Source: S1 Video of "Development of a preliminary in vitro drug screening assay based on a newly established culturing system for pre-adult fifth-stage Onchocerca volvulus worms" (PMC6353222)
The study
The authors culture larvae of the human parasitic nematode Onchocerca volvulus from the infective third stage (L3) towards pre-adult fifth-stage worms (L5), and test candidate drugs on them. L5 are kept in transwell inserts (3 µm pore polyester membrane) above a monolayer of human endothelial cells (HUVEC) in 24-well plates.

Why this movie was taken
It is one of three example clips illustrating how worm motility was scored by eye. Observers, blinded, scored movement every 2-3 days on a five-step scale (0, 25, 50, 75, 100%). The clip shows live L5 worms, single panel, filmed on a Nikon TS100 inverted microscope with a DS-Fi2 camera. No marker or stain is mentioned for it. The drug treatment, if any, and worm age are not stated for this clip. No scale bar, clock or frame interval is given; many video frames are duplicates.

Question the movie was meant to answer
How, and how much, do the worms in this field move over the clip?

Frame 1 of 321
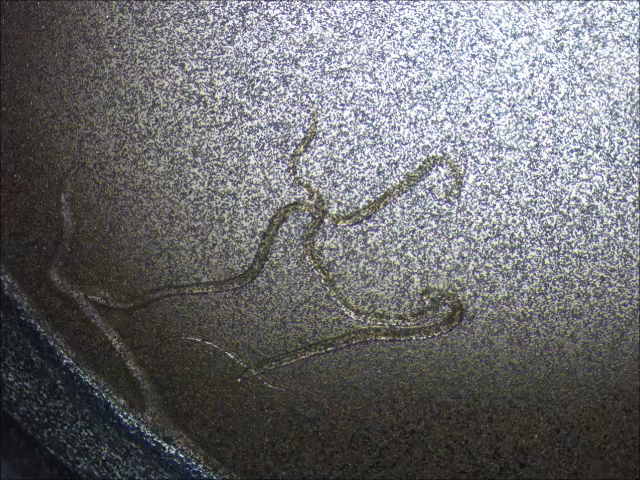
Several pre-adult *Onchocerca volvulus* worms lie on the insert's porous membrane, which gives the grainy background. The endothelial monolayer sits below and is not resolved; in this culture system it probably supports the worms with secreted factors that diffuse through the pores.

Each worm is a pressurised tube: a flexible collagen cuticle around fluid, with longitudinal muscle but no circular muscle. Work in other nematodes shows that excitatory cholinergic and inhibitory GABAergic motor neurons contract one side while relaxing the other, so the body bends and the cuticle and internal pressure restore it. Motility therefore reads out nerve, muscle and energy supply together, although a drug can paralyse a worm without killing it.

At least two long worms cross near the middle of the field, holding smooth, alternating bends and, at some ends, tight hooks. The bodies look slender and continuous, with no obvious rupture or collapse. Another elongated body, blurred and so probably at a different height, lies beside the insert wall. The thin, bright thread near the lower worm could be a narrow body end or cast cuticle from the last moult; I cannot tell which.

These curves could be active bends or fixed postures. One frame cannot separate them, so the test is whether bends change or travel along each body.

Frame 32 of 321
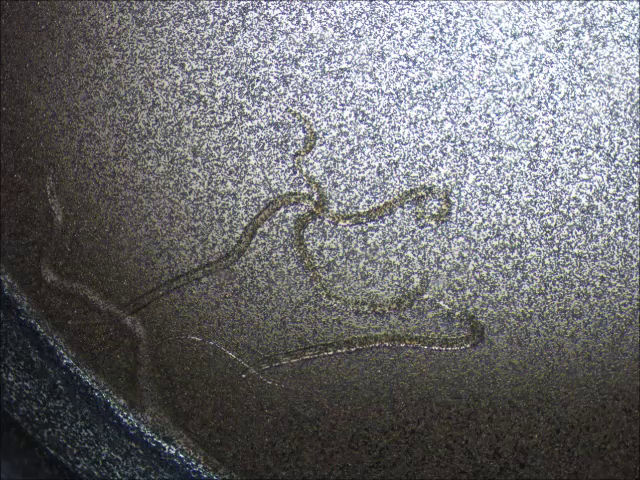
The worms are actively bending, so the curves in the first frame were not all fixed postures. Worms at the crossing change shape along much of their length. One free end tightens early from an open hook into a nearly closed loop and then holds it, the thin upper end reverses its lean, and the arm toward the wall straightens mostly late in the interval. The blurred worm beside the wall also re-bends, so it is alive and motile.

Unequal timing between segments suggests local muscle contraction and relaxation under working motor neurons, rather than passive drift. The crossing itself barely moves, so bending yields little net travel; entanglement probably contributes, as may poor grip on the flat membrane.

At the lower bend, two overlapping bodies slide apart, suggesting that the lower worm is a separate animal. The thin bright thread keeps its shape while the worm beside it shifts, favouring cast cuticle or other inert material over a living body end.

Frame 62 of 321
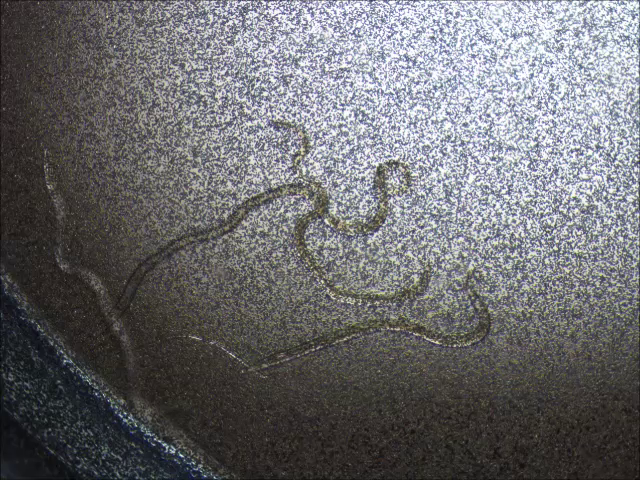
The worms keep bending actively but gain little ground. The free arm beyond the crossing opens its closed loop early and deepens the bend next to it, drawing its end back toward the crossing; the hook then tightens again. That reversal argues against a rigid, contracted posture and suggests alternating contraction and relaxation of opposing muscle. The bend mostly deepens in place, so I see no clear wave running along the body.

The lower worm swings its folded-back end outward and develops a second, opposite bend. Its tip is now clear of the neighbouring free end, which confirms a separate animal. Late on, the wallward arm arches and the thin upper end hooks, while the blurred worm straightens its bend and reaches farther along the wall. By contrast, the C-shaped arm below the crossing barely changes, so activity is uneven among the entangled bodies.

Overall movement falls to roughly half midway through the interval, without stopping, and then picks up again, so the lull is probably real. The bright thread's outer tail is drawn in where the lower worm lies across it, while its other half stays fixed, as a flexible, passive strand would behave.

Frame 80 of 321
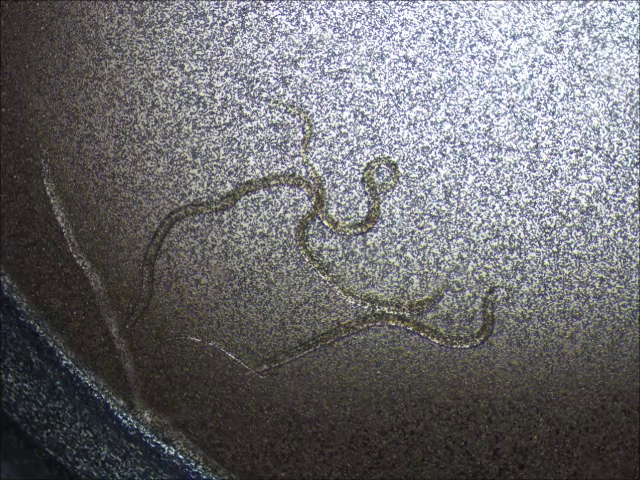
The C-shaped arm below the crossing, nearly still before, now opens its bend and lowers its end until it meets or overlaps the lower worm, so its earlier quiet was a pause rather than paralysis. Most of this happens late, just as the thin upper end unfolds and reaches away from the crossing. The two may be opposite ends of one animal, but I cannot trace the body through the overlap.

The wallward arm bends more sharply, and its main curve shifts from near the wall toward the crossing. That is the best hint so far of a bend travelling along a body, as sequential muscle activation would produce, although local deepening could look similar. The free arm instead tightens its hook into a closed ring, while the lower worm relaxes its folded-back end and the blurred worm straightens.

The crossing still holds its place, so all this bending yields little travel. The bright thread does not change in this interval, in keeping with inert material.

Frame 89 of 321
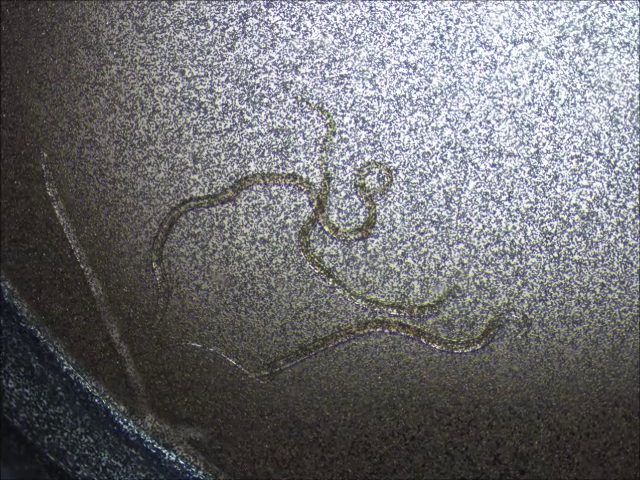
Bending continues in most of the worms, and opposing muscle still releases as well as contracts. The lower worm relaxes its hook until that end points outward, and its tip turns faint, probably because it lifts or dips out of focus. Its opposite end stays beside the bright thread, so the movement is concentrated at one end and carries the worm nowhere. The C-shaped arm keeps its curve but turns its end up slightly, and a clear gap opens between it and the lower worm; the contact was therefore temporary, not attachment.

The wallward arm deepens its bend and draws its end away from the wall, with the tip also fading. This extends the earlier change, but the curve does not clearly travel, so a propagating wave remains unproven. The thin upper end swings toward the free arm, whose ring stays closed while its adjoining U narrows, suggesting sustained contraction at the tip. The blurred worm shows a new side bend at its wall end.

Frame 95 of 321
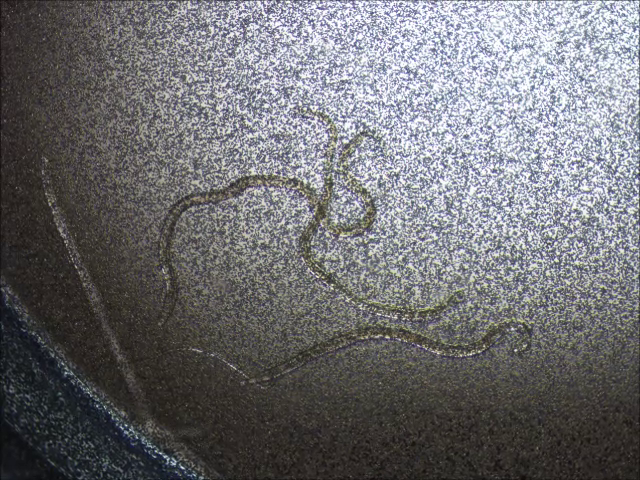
The free arm now releases its ring, so the tight coil was a reversible contraction rather than a locked posture. The ring first opens into a hook, then unrolls further to a shallow curve beside the thin upper end. The U next to the crossing stays bent, so relaxation is local to the outer segment, probably as the shortened muscle on the inner side lets go and the opposing side pulls. This fits independent timing along the body, but I see no bend passing from one segment to the next.

The lower worm arches its outer end and curls the tip back down, where it comes into focus; the faint tip seen before was therefore out of plane, not damaged. Its other end still lies across the bright thread. Membrane, wall and thread all shift together by up to about half a body width, because the plate moves in the view, so the worm is not seen to push or pull the thread. The plate movement coincides with the uncoiling, so a reaction to the disturbance, or fluid drag, could have contributed. The wallward arm adds a small opposite bend near its tip, while the C-shaped arm and blurred worm change little.

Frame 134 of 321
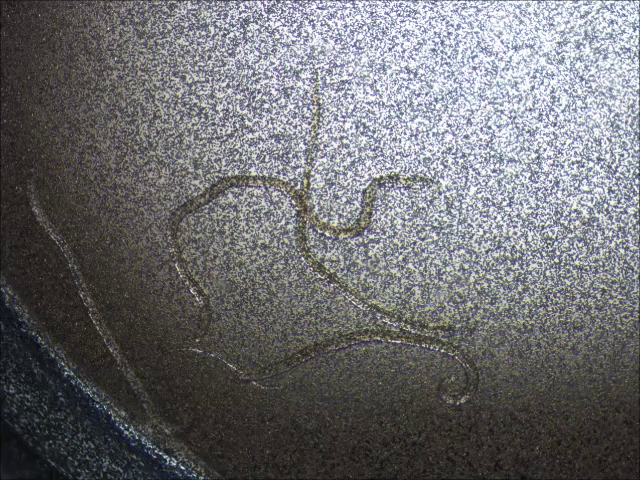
The free arm now runs through a cycle of release, contraction and release, showing that its muscle can re-engage soon after relaxing. It first swings wide of the thin upper end as the U beside the crossing opens, then curls its tip down into a hook, and finally unrolls the hook while the U deepens again. The inner and outer segments therefore bend in partly opposite phases, as coordinated motor control would produce, though I still cannot follow one bend travelling along the body.

The thin upper end straightens progressively from its hook. Late on, the C-shaped arm also straightens and meets or overlaps the lower worm again. This second coincidence makes it more likely that the two are ends of one animal, with the wallward and free arms forming another.

The lower worm loses its opposite bend and coils its outer end inward. The wallward arm draws its tip farther from the wall, and the blurred worm bows slightly. The crossing shifts only a little, so vigorous bending still yields little travel.

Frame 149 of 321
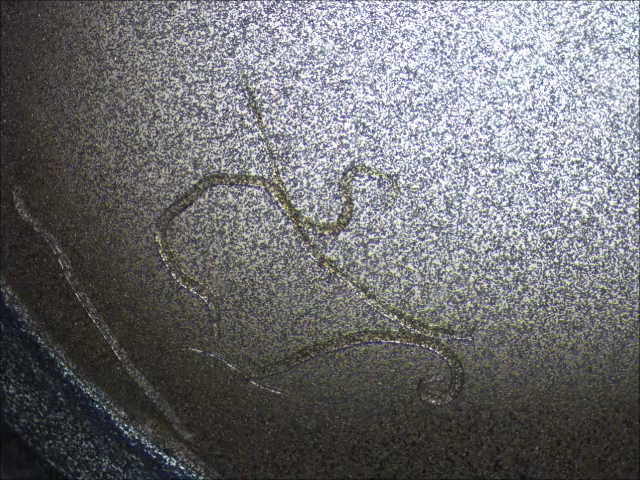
The slimmer worm at the crossing is straightening, which probably means its bent side is relaxing. Its C-shaped arm flattens and its thin upper end tilts toward the wall until the two form one nearly straight line, with the lower end sliding farther past the lower worm. This is the strongest support yet that they are opposite ends of one slender animal, and that the wallward and free arms are a thicker second worm.

The thicker worm keeps bending: its free arm narrows the U and later turns its tip down into a rounded hook. It also shifts toward the wall by about one to one and a half body widths, mostly early, taking the crossing with it. Because the two worms lie side by side there, one probably pushes or drags the other, so this is modest displacement rather than proven crawling.

The lower worm's coil loosens slightly and swings inward, while the blurred worm kinks near one end and moves along the wall.

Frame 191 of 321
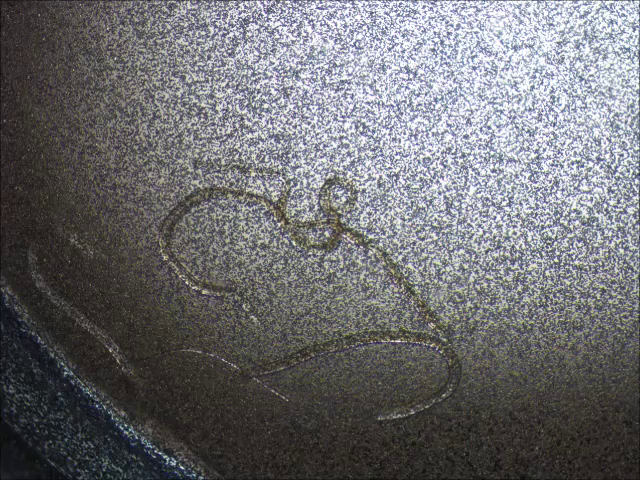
The slim worm switches from straightening back to active bending. Its upper end folds toward the wall at a bend just beyond the crossing, which deepens in place, while its lower half bows outward. Its middle also peels away from the thicker worm's U, so the two now meet at two points around a lens-shaped gap. At the wallward point they may only press together, since one true crossing is enough to explain where the ends lie. Contact over such a length still probably limits travel.

The thicker worm curls its free arm from an open hook into a closed ring and holds it, repeating the earlier coil. Recurrence after full release suggests a repeated motor pattern rather than a failing muscle.

The lower worm holds its coil at first, opens it abruptly, then extends that end slowly, probably as inner-side muscle relaxes. Its other end stays by the thread. The thread's tail swings straight beyond the worm while the rest of the thread stays put, so the worm probably drags it passively.

The blurred worm appears much shorter. Nematodes cannot contract that far lengthwise, so it has probably folded or tilted out of focus; a faint segment near its upper end may be part of it.

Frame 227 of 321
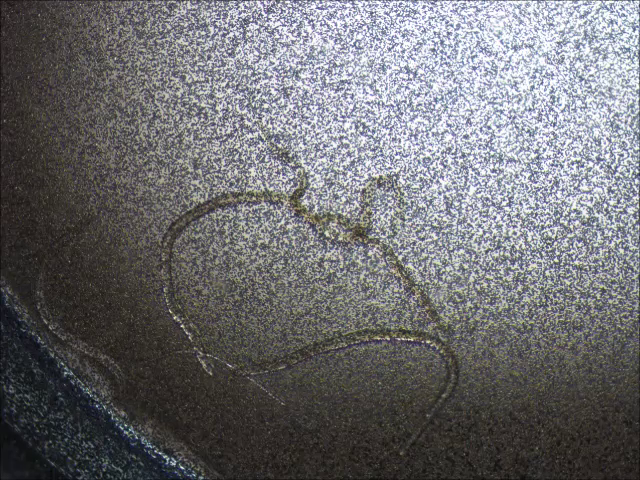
The thicker worm now unbends along nearly its whole length, in sequence. Its wallward arm opens from a C and sweeps down across the bright thread. The U at the crossing then flattens, and last the free arm's ring opens into a hook. This order could reflect muscle relaxation passing along the body under coordinated motor control. However, the extending arm may also pull slack out of the U, so it does not prove a travelling neural wave.

The two worms stay intertwined as the gap between them shrinks, which fits a physical tether limiting travel. The slim worm opens the sharp bend beyond the crossing and swings its upper end away from the wall, so that fold was also reversible.

The lower worm straightens its outer end early, then mostly holds it, while its other end stays beside the thread. The blurred worm's faint segment swings outward and now looks continuous with its body, supporting folding rather than true shortening.

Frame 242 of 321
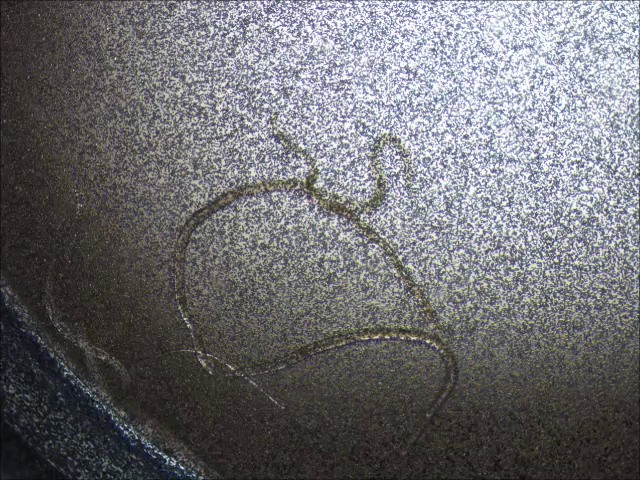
The intertwined pair stays linked but shifts slightly away from the wall, as bending moves the shared middle by roughly one to two body widths. The gap between the two bodies closes early and they lie pressed together. The wallward arm is carried inward along most of its length while its tip stays beside the bright thread, so that arm probably pivots rather than crawls.

The free arm extends away from the crossing and keeps its outer hook. Late on, the sharp angle at its base becomes a smooth, opposite curve, turning the arm into an S. That fits muscle on opposite sides contracting in neighbouring segments, although release of the tether could contribute.

With the bodies aligned, the long wallward arc also runs smoothly into the arm reaching the lower worm, so my earlier pairing of ends into a thick and a slim worm is less secure.

The lower worm barely moves, while the blurred worm's wall end now looks forked, probably from folding over itself.

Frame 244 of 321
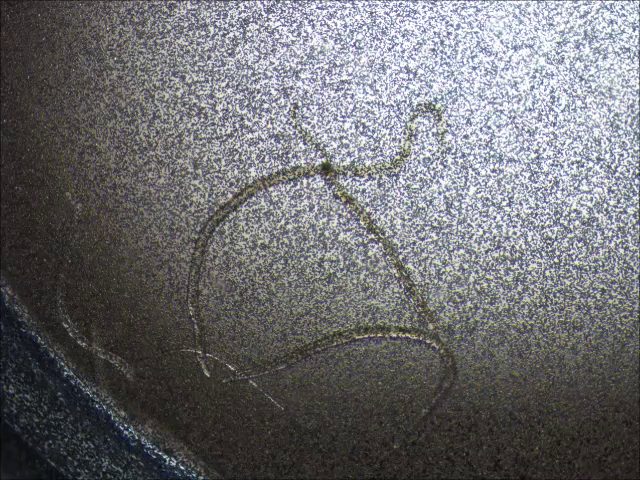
The two joined worms pull apart along the stretch where they lay pressed together, and now touch only at one clean crossing. The wallward arc runs smoothly through this crossing into the free arm, while the slim worm passes almost straight from its thin upper end to the arm over the lower worm. This restores the original pairing of ends that I doubted in the last note, and argues against a tight knot.

The slim worm has lost the sharp kink beside the crossing, probably as local muscle relaxed or the other body stopped pushing on it. The thicker worm carries its free arm several body widths away from the wall with the outer hook retained, while its opposite tip stays beside the bright thread, so it extends about a near-fixed end.

The blurred worm loses its forked look, supporting a temporary self-overlap. With so many changes over two frames, a skip in the recording is possible, so I would not infer speed.

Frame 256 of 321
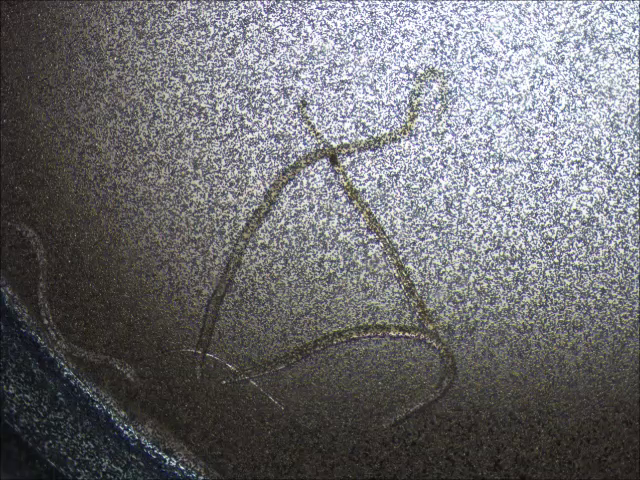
The thicker worm unbends its wallward arm from a broad arc into an almost straight limb, probably as muscle on the inner side of the bend relaxes. It changes slowly at first, then abruptly at the end. Its far tip stays near the bright thread, so the straightening arm seems to push the rest of the body outward: the crossing shifts by about a body width and the free arm reaches farther with its hook kept. The crossing also moves closer to the slim worm's upper end while that worm stays almost straight, so the bodies can slide past each other, further evidence against a tight knot.

The lower worm curls its outer end inward early, then pauses, with its other end still beside the thread.

The blurred worm swings its far half steadily toward the wall and now shows as one long sinuous body. This supports tilting out of focus, besides any folding, as the reason it looked short. The abrupt step could again be a recording skip.

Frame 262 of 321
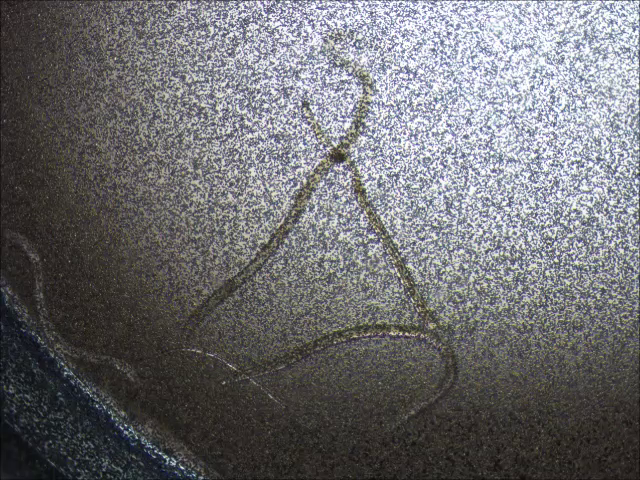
The thicker worm reverses curvature along much of its body, which probably means muscle on the side that had been stretched is now contracting, not just that the other side is relaxing. Its wallward arm passes from a broad arc through nearly straight to a shallow opposite curve. The free arm meanwhile sweeps up and over toward the slim worm's upper end, moving most in the later part of the interval and keeping its outer hook. The bend at the free arm's base stays about the same distance from the crossing, so this looks more like a pivot plus local rebending than a wave travelling along the body.

The wallward tip pulls back from the bright thread, or fades out of focus, while the thread holds still. The tip was therefore not fixed there, and my pivot point was only temporary. The crossing barely moves. The slim worm gains a slight kink just below it, probably pushed by the other body. The lower and blurred worms change little.

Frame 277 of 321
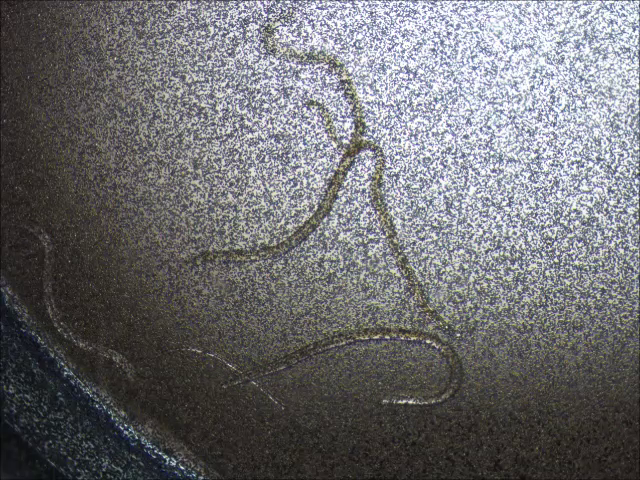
The thicker worm carries its curvature reversal further, deepening the wallward arm's new bend, so muscle on the newly shortened side is probably still contracting. The arm's end briefly droops into an S, then lifts away from the thread, which stays put. This confirms that the tip has left it rather than merely faded.

The free arm reaches farther from the crossing, hook kept. Its visible length beyond the crossing also seems to increase, so the worm may be sliding forward through the contact. Foreshortening or focus could contribute.

The slim worm's slight kink beside the crossing grows into a rounded bend while its thin upper tip hooks toward the wall. The simultaneous hook favours active bending, though the neighbour's push may add to the kink. Its other end moves outward along the lower worm.

The lower worm curls its outer end inward, and the blurred worm bows away from the wall. Several worms jump together at the end, suggesting another recording skip.

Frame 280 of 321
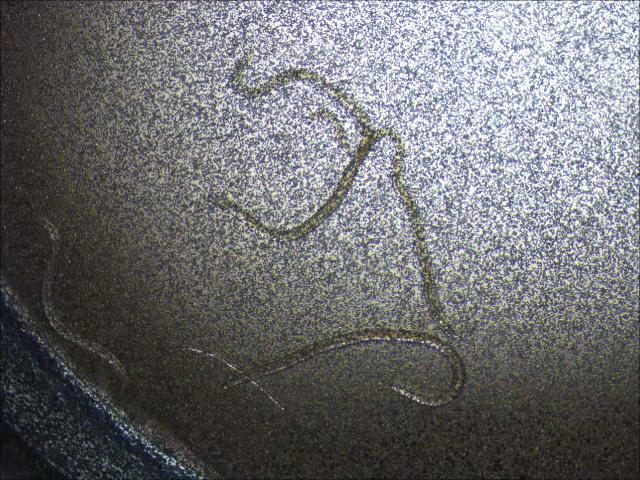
The thicker worm bends both arms toward the wall side, so its body now approaches a broad C with the crossing at its apex. The wallward arm deepens from a shallow arc into an open hook as its tip lifts farther from the thread, while the free arm swings down toward the wall and sharpens its outer hook. Muscle on one side is probably contracting along much of the body, with opposite bending only near the free arm's end.

Both arms keep about the same visible length beyond the crossing, so the forward sliding I suggested does not continue here; the crossing itself shifts about a body width away from the wall. The slim worm is carried with it and its bend there tightens, which favours a push from its neighbour, although its own contraction could add. Its upper end turns faint, probably tilting out of focus.

The lower worm curls its outer tip further inward, and the blurred worm shifts slightly. Such large changes over three frames again suggest a recording skip.

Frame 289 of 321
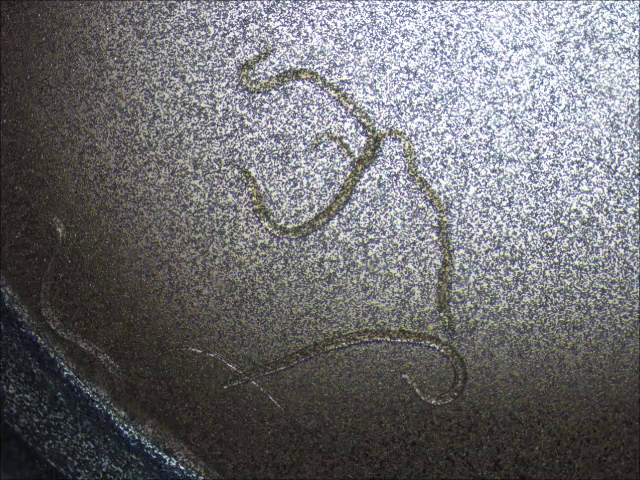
The thicker worm keeps curling both ends, so muscle shortening on one side of its wallward arm probably continues. That arm's hook deepens steadily into a J as its outer part swings up and back toward the crossing. The free arm folds its outer end back, away from the wall, turning an open hook into a tight one while the inner part of the arm hardly changes. Neighbouring segments therefore bend in opposite directions, as local control of opposing muscle would produce.

The slim worm bows its lower half outward, forming alternating bends below the crossing. Because these extend well beyond the contact, its own muscle is probably acting, so a push from its neighbour no longer explains its shape alone. Its upper end also hooks more toward the wall.

The lower worm curls its tip further inward, while its other end and the thread stay put. The blurred worm shifts slightly. The crossing moves by only a fraction of a body width, so strong bending again yields almost no travel.

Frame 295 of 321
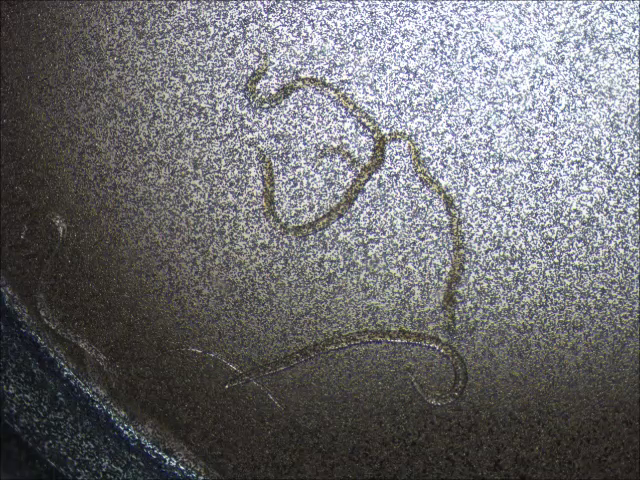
The thicker worm is closing its broad C, which suggests that muscle shortening on its inner side continues in both arms. The J of its wallward arm tightens steadily as the outer part swings from leaning away to nearly upright. The bend partway along its free arm deepens too, tipping the outer hook toward the J with its own curl little changed. The two ends therefore approach each other, while the hook remains an opposing bend, probably held by muscle on the other side.

The slim worm bows its lower half farther outward, well clear of the contact, again favouring its own muscle. Its upper end fades, probably tilting out of focus. The crossing shifts by less than a body width.

The blurred worm shows a faint hooked segment late in the interval, at the end that had looked blunt. That end may have curled over or simply come into focus, so its visible length still underestimates the animal. The lower worm and the bright thread hardly change.

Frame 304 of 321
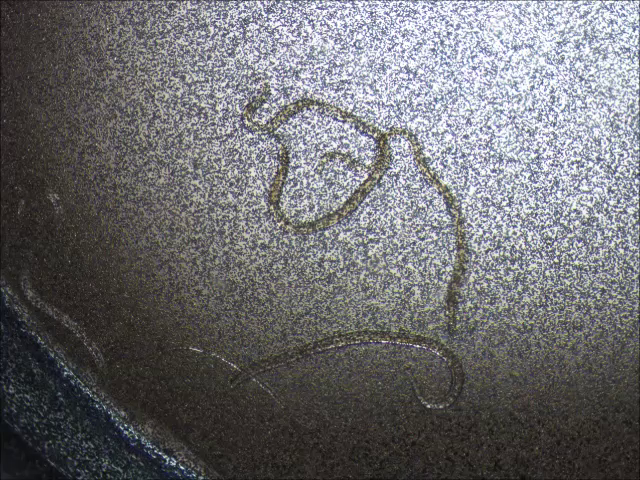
The thicker worm closes its broad C into an almost complete ring, probably because muscle on the inner side stays shortened along most of its length. Its two arms approach steadily: the free arm lowers as the bend partway along it deepens, while the outer part of the wallward arm leans inward. By the end, the wallward tip meets or overlaps the base of the free arm's hook. That arm also develops a slight outward bend just before its tip, so its end is under opposite, local control or is being deflected by the other arm. The overlap does not show attachment.

The slim worm's upper end reappears as a clear hook inside the ring, supporting a tilt out of focus earlier. Its bend at the crossing persists, and the crossing hardly moves.

The blurred worm bows more of its near-wall segment while its far hook shifts and fades, so it is still moving partly out of plane. The lower worm slides only slightly along the stationary thread.

